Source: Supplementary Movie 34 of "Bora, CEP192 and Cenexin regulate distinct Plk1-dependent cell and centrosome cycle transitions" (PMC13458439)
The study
The authors ask how the mitotic kinase Plk1 is switched on at different stages of the cell and centrosome cycles in human cells, by comparing its co-activators (Bora, Cep192, Cenexin) and its upstream kinase Aurora A.

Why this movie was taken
It is one of a pair following Aurora A or Plk1 relative to centrosomes in living hTERT-RPE1 cells synchronised in G1 with a Cdk4/6 inhibitor (palbociclib). From the order in the text this is probably the Aurora A-mVenus movie (green), the other showing Plk1-EGFP, but its own description was not available. Red should be mScarlet3-PACT, a centrosome marker; blue is probably a DNA dye labelling nuclei (not stated). Single merged panel. The printed clock runs from 03:00 to 05:30, read as hours:minutes, about 10 min per frame over 16 frames; its zero point is not stated, possibly release from the inhibitor. Scale bar length not confirmed. Brightness, contrast and gamma were adjusted for the related figure panels.

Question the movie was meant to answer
Is the green-tagged kinase detectable at the red-marked centrosomes in this time window, and does this change over time?

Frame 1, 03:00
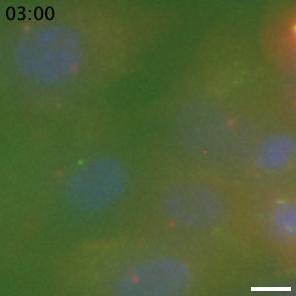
These are human RPE1 cells held in or leaving a G1 arrest, in which the Cdk4/6 inhibitor palbociclib prevents Rb phosphorylation and S-phase entry. Each G1 cell normally has one centrosome, a centriole pair in pericentriolar material, marked here by the PACT domain. The tagged kinase is probably Aurora A, which activates Plk1 by phosphorylating its T-loop with help from co-activators: Bora in the cytoplasm, Cep192 at centrosomes. In other work, APC/C-Cdh1 keeps Aurora A low in G1, and it accumulates at centrosomes toward mitosis. The movie asks whether any kinase is already there in this earlier window.

Most cells look like interphase cells, with smooth oval nuclei and no condensed chromosomes, and small PACT foci lie beside or over several of them. The kinase signal is mostly a diffuse haze, part of which may be background, and most PACT foci show no obvious kinase enrichment. One cell has a sharp kinase focus at its nuclear edge, but little PACT there. It could be a centrosome in a cell expressing little marker, or an aggregate; following its position should help. Two smaller, brighter nuclei, one flanked by bright streaks, and an intensely bright cell may be recently divided or unhealthy, so I would not read them as typical G1.

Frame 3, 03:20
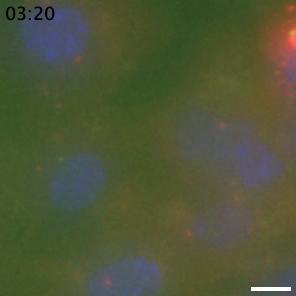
The kinase is becoming less concentrated at the one focus where it stood out, rather than building up at centrosomes. This focus keeps its place at the nuclear edge as the nucleus shifts, falling to about half its 03:00 contrast at 03:10 and 40% at 03:20, still detectable. Moving with the nucleus suits a centrosome or a perinuclear aggregate, but the nearest PACT spot travels more than half a scale-bar length away, so the two never coincide. The diffuse kinase haze drops only about 12%, evenly across the field, which suits fading background more than degradation in cells. Fading at that rate would not explain the focus, so focal drift or real loss contributes. PACT foci at other nuclei persist without obvious kinase enrichment, as expected if kinase levels are low in G1.

The small nucleus flanked by bright streaks was cut by the edge of the view, and which nucleus it becomes is uncertain, so an apparent enlargement may simply be its entry into view. The streaks were bright in the marker channel as well as the kinase channel, and faint two-channel specks follow. Autofluorescent or aggregated material explains them at least as well as Aurora A on spindle remnants. A recent division remains possible, but it was not seen.

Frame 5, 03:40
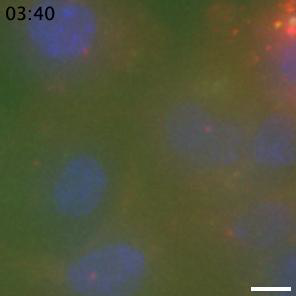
The kinase still does not collect at most centrosomes in this G1-synchronised population. The nuclear-edge kinase focus fades to about a quarter of its 03:00 contrast by 03:30 but is still faintly there at 03:40, while the nearby PACT spot, now about three quarters of a scale-bar length away, persists without kinase. That makes a separate small aggregate or vesicle more likely than kinase loaded on that centrosome, with focal drift possibly adding to the dimming.

The cells are migrating, and their centrosomes largely travel with their nuclei. One pale nucleus moves about a scale-bar length with its PACT focus staying at its trailing edge. This coupling, which in other cells depends on microtubules, dynein and nuclear-envelope linkers, supports calling these foci centrosomes. The brighter nucleus that overlapped its neighbour slides clear and becomes rounder and paler, compatible with continued decondensation but also with a change in shape or focus.

The intensely bright cell contains many scattered puncta, some bright in both marker channels. They are too numerous for normal centrosomes, so probably aggregates or autofluorescent lysosomes, and not evidence of centrosomal kinase.

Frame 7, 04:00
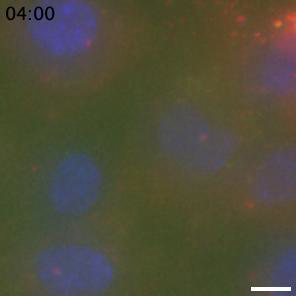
The G1-synchronised cells keep their centrosomes, and most show no kinase recruitment to them. The exception is the focus at the large, pale, notched nucleus, where a faint kinase component coincides with PACT at 03:50; the other PACT foci that I can follow lack a clear match. The diffuse kinase signal falls further by a similar amount everywhere in the field. Fading background or bleaching explains such a uniform fall better than degradation inside cells.

A faint kinase speck shows at the edge of the oval nucleus at 03:50 and is weaker at 04:00. It sits where the earlier kinase focus should be after the nucleus's small movements, so it is probably the same structure, and its slight recovery at 03:50 suggests focal drift. It stays about 0.8 scale-bar lengths from the nearest PACT spot, so it does not behave like kinase building up on that centrosome.

Migration continues, with nuclei and centrosomes moving as units. One nucleus slides nearly a scale-bar length with its PACT focus toward its leading end, while the pale nucleus near the bright cell travels further with its focus alongside. The centrosome can therefore sit ahead of or beside a moving nucleus, not only behind it.

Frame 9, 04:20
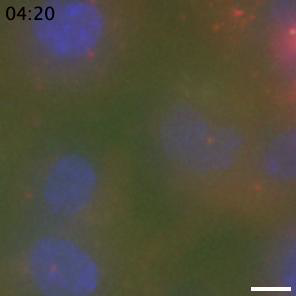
One centrosome in these G1-synchronised cells now carries a weak kinase signal, while most of the others still show none. At the PACT focus over the pale, notched nucleus, the kinase component is faint at 04:00 and strengthens by 04:10 and 04:20, while PACT there stays nearly constant. That suggests a small amount of kinase on the pericentriolar material. The PACT focus at the upper nucleus is brighter still and has no kinase signal, so spill-over from the marker is an unlikely cause. The signal is near the noise limit, and one focus cannot speak for the population. This focus lies just inside the nuclear notch, which deepens a little. In other cells, microtubules and dynein anchored at the centrosome can indent the envelope, although here cell shape may be responsible.

The nucleus to its right carries its PACT focus along as it moves. By contrast, the focus beside the oval nucleus travels over half a scale-bar length while that nucleus barely shifts, so centrosome and nucleus are only loosely coupled there, or the focus belongs to a neighbour. The lower nucleus rotates as its focus stays nearly still.

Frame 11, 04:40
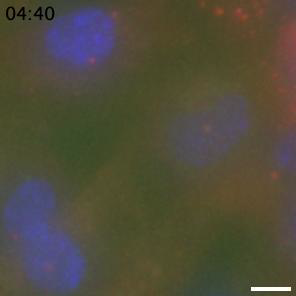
The kinase signal at the notch centrosome continues: weaker at 04:30, it is clear at 04:40, when it is stronger relative to PACT than at 04:20. Kinase gained while PACT dims is hard to explain by focus alone, since a sharper focus should brighten both, so weak kinase loading on this centrosome is the better reading. PACT foci at the lower and oval nuclei show little or none. The focus stays by the notch while the nucleus changes shape, which fits a centrosome pressing on or tethered to the envelope without proving either.

The oval nucleus now migrates about a scale-bar length, mostly after 04:30, and its PACT focus travels a similar distance. My earlier suggestion of loose coupling therefore needs softening: the centrosome may have moved first, with the nucleus catching up. A faint kinase-only speck is again detectable at this nucleus's edge, on the side away from its PACT focus, which argues against that speck being the same centrosome. The nucleus ends partly over the lower one, where their DNA signals add, more likely two cells overlapping than nuclei fusing.

The upper nucleus has a second marker spot near its opposite edge, with a faint kinase component that the first spot lacks. It could be a neighbour's centrosome or an aggregate, so I would not call it centrosome separation.

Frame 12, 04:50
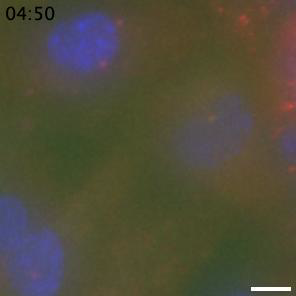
The centrosome at the nuclear notch keeps its kinase, with PACT and kinase signals coinciding at 04:50 as they did at 04:40. Its persistence in the same moving structure makes random noise unlikely and favours a small pool of kinase on this pericentriolar material, whereas the first PACT focus at the upper nucleus is brighter and carries little. The focus also shifts about a quarter of a scale-bar length to the mouth of the notch, farther than the nucleus moves, so this centrosome is repositioning relative to the envelope, probably through its microtubules.

The two overlapping nuclei travel about half a scale-bar length together, the lower one with its PACT focus, while their paired outlines stay distinct, supporting overlap rather than fusion.

Both marker spots at the upper nucleus shift farther than the nucleus itself, and their spacing narrows from about 1.3 to 1.1 scale-bar lengths as the first slides along the edge. The second keeps a faint kinase component. It could be a separated centriole, a neighbour's centrosome or an aggregate.

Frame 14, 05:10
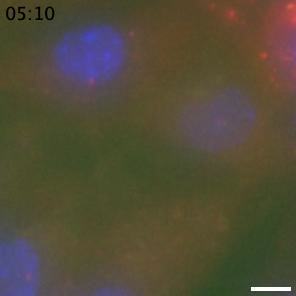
The notch centrosome still carries kinase at 05:00, as clearly as at any time so far, but both its PACT and its kinase are faint by 05:10. Because PACT roughly halves as well, a focus change explains this fading better than selective kinase loss. Meanwhile the notch becomes shallower and the focus lies farther inside the nuclear outline, probably above or below the nucleus.

The upper nucleus moves with little rotation, its DNA-dense spots keeping their arrangement, while one PACT focus follows and the other slides along its edge. Their spacing grows steadily from about 1.1 to 1.5 scale-bar lengths. The focus that follows has a faint kinase component and the sliding one has almost none, so the two are not equivalent. This could be a motile daughter centriole, a separating centrosome, a neighbour's centrosome or an unrelated aggregate; two foci alone do not show duplication.

The overlapping nuclei are different cells' nuclei or at least separable: one leaves the view without its partner. The remaining nucleus moves over half a scale-bar length, outpacing its PACT focus, which ends near the trailing edge.

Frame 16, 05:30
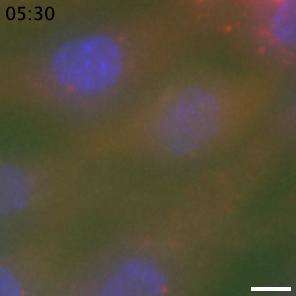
The G1-synchronised cells finish the recorded window with kinase weakly present at a minority of centrosomes and no strong recruitment anywhere. The focus at the pale nucleus shows kinase again at 05:20, nearly matching its dimmed PACT, but neither can be followed confidently at 05:30, after the nucleus moves over half a scale-bar length and narrows, its notch nearly smoothing out. Loss of both signals favours movement out of focus over kinase release. The lower nucleus entering the view carries a clear PACT focus at its edge without obvious kinase.

At the upper nucleus, the two foci separate further, from about 1.5 to 1.75 scale-bar lengths. The lower one slides along the envelope, mostly after 05:20, while the DNA-dense spots barely rearrange, so nuclear rotation does not explain it. Microtubule-based transport is plausible. The lower focus gains no kinase, while the other keeps a faint component, and their identity remains unresolved.

Overall, the movie supports little or no kinase at most centrosomes and a weak pool at one, perhaps a few; faint signal and background cannot establish complete absence elsewhere.

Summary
In these G1-synchronised RPE1 cells, centrosomes persist and move, and most carry little or no tagged kinase, probably Aurora A. In other work, APC/C with Cdh1 (FZR1) destroys Aurora A during and after mitotic exit (PMC7328152), and Aurora A later activates Plk1 with co-activators such as Bora (PMC4462105). The exception is the PACT focus at a notched nucleus: its faint kinase signal roughly doubles between 03:00–04:00 and 04:10–05:00 while PACT does not rise. Both fade at 05:10, kinase is visible again at 05:20, and the focus is lost at 05:30. A separate sharp kinase focus at another nuclear edge falls to about a quarter by 03:40 and lingers faintly, away from PACT. The diffuse kinase haze drops about 20% before 04:20, evenly across the field, which suits fading background rather than degradation. Meanwhile the cells migrate, and most centrosomes travel with their nuclei, ahead, behind or alongside, probably through microtubules and envelope linkers. I saw no mitotic entry among the cells I could follow.

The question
The movie answers partly. Kinase is weakly detectable at one centrosome, the notch focus, most clearly at 04:40–05:00. The first PACT focus at the upper nucleus and those of the oval and rightmost pale nuclei stay near zero, although some are brighter in PACT, so marker spill-over is unlikely. The lower nucleus's focus and the second one at the upper nucleus have traces near the noise limit. The change over time is a modest rise at one centrosome, not a shared rise or fall. The bright kinase focus at 03:00 is not convincingly centrosomal. Adjusted contrast and gamma prevent absolute quantification, the kinase's identity and the clock's zero are unconfirmed, and no mitotic cell serves as a positive control.

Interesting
A centrosome sits in or near a nuclear notch from 03:40 to 05:10, and the notch has nearly smoothed out by 05:30. Centrosomal microtubules and dynein may indent the envelope; low to moderate confidence. Imaging lamin and microtubules in three dimensions, with dynein inhibition or nocodazole, would test this.

The upper nucleus has two marker foci, whose spacing grows from about 1.1 to 1.75 scale-bar lengths between 04:50 and 05:30. Candidate pairs lie about 1.3 apart at 03:10 and 04:20 and 0.9 at 04:00, so the spacing fluctuates, though it ends wider than in these earlier frames. A motile centriole, a neighbour's centrosome or an aggregate is possible; low confidence. Centrin and CEP164 labelling would identify each focus. This nucleus's DNA signal also nearly doubles by 05:00 with little growth, too fast for a whole S phase, so dye uptake or focus is more likely.

At 03:00, two small bright nuclei lie close together, one flanked by streaks bright in both the marker and kinase channels. They may be daughters of a late division that escaped synchronisation, but the two-channel signal fits autofluorescent material at least as well as Aurora A on spindle remnants; low confidence. Earlier imaging with tubulin and a FUCCI reporter would decide.

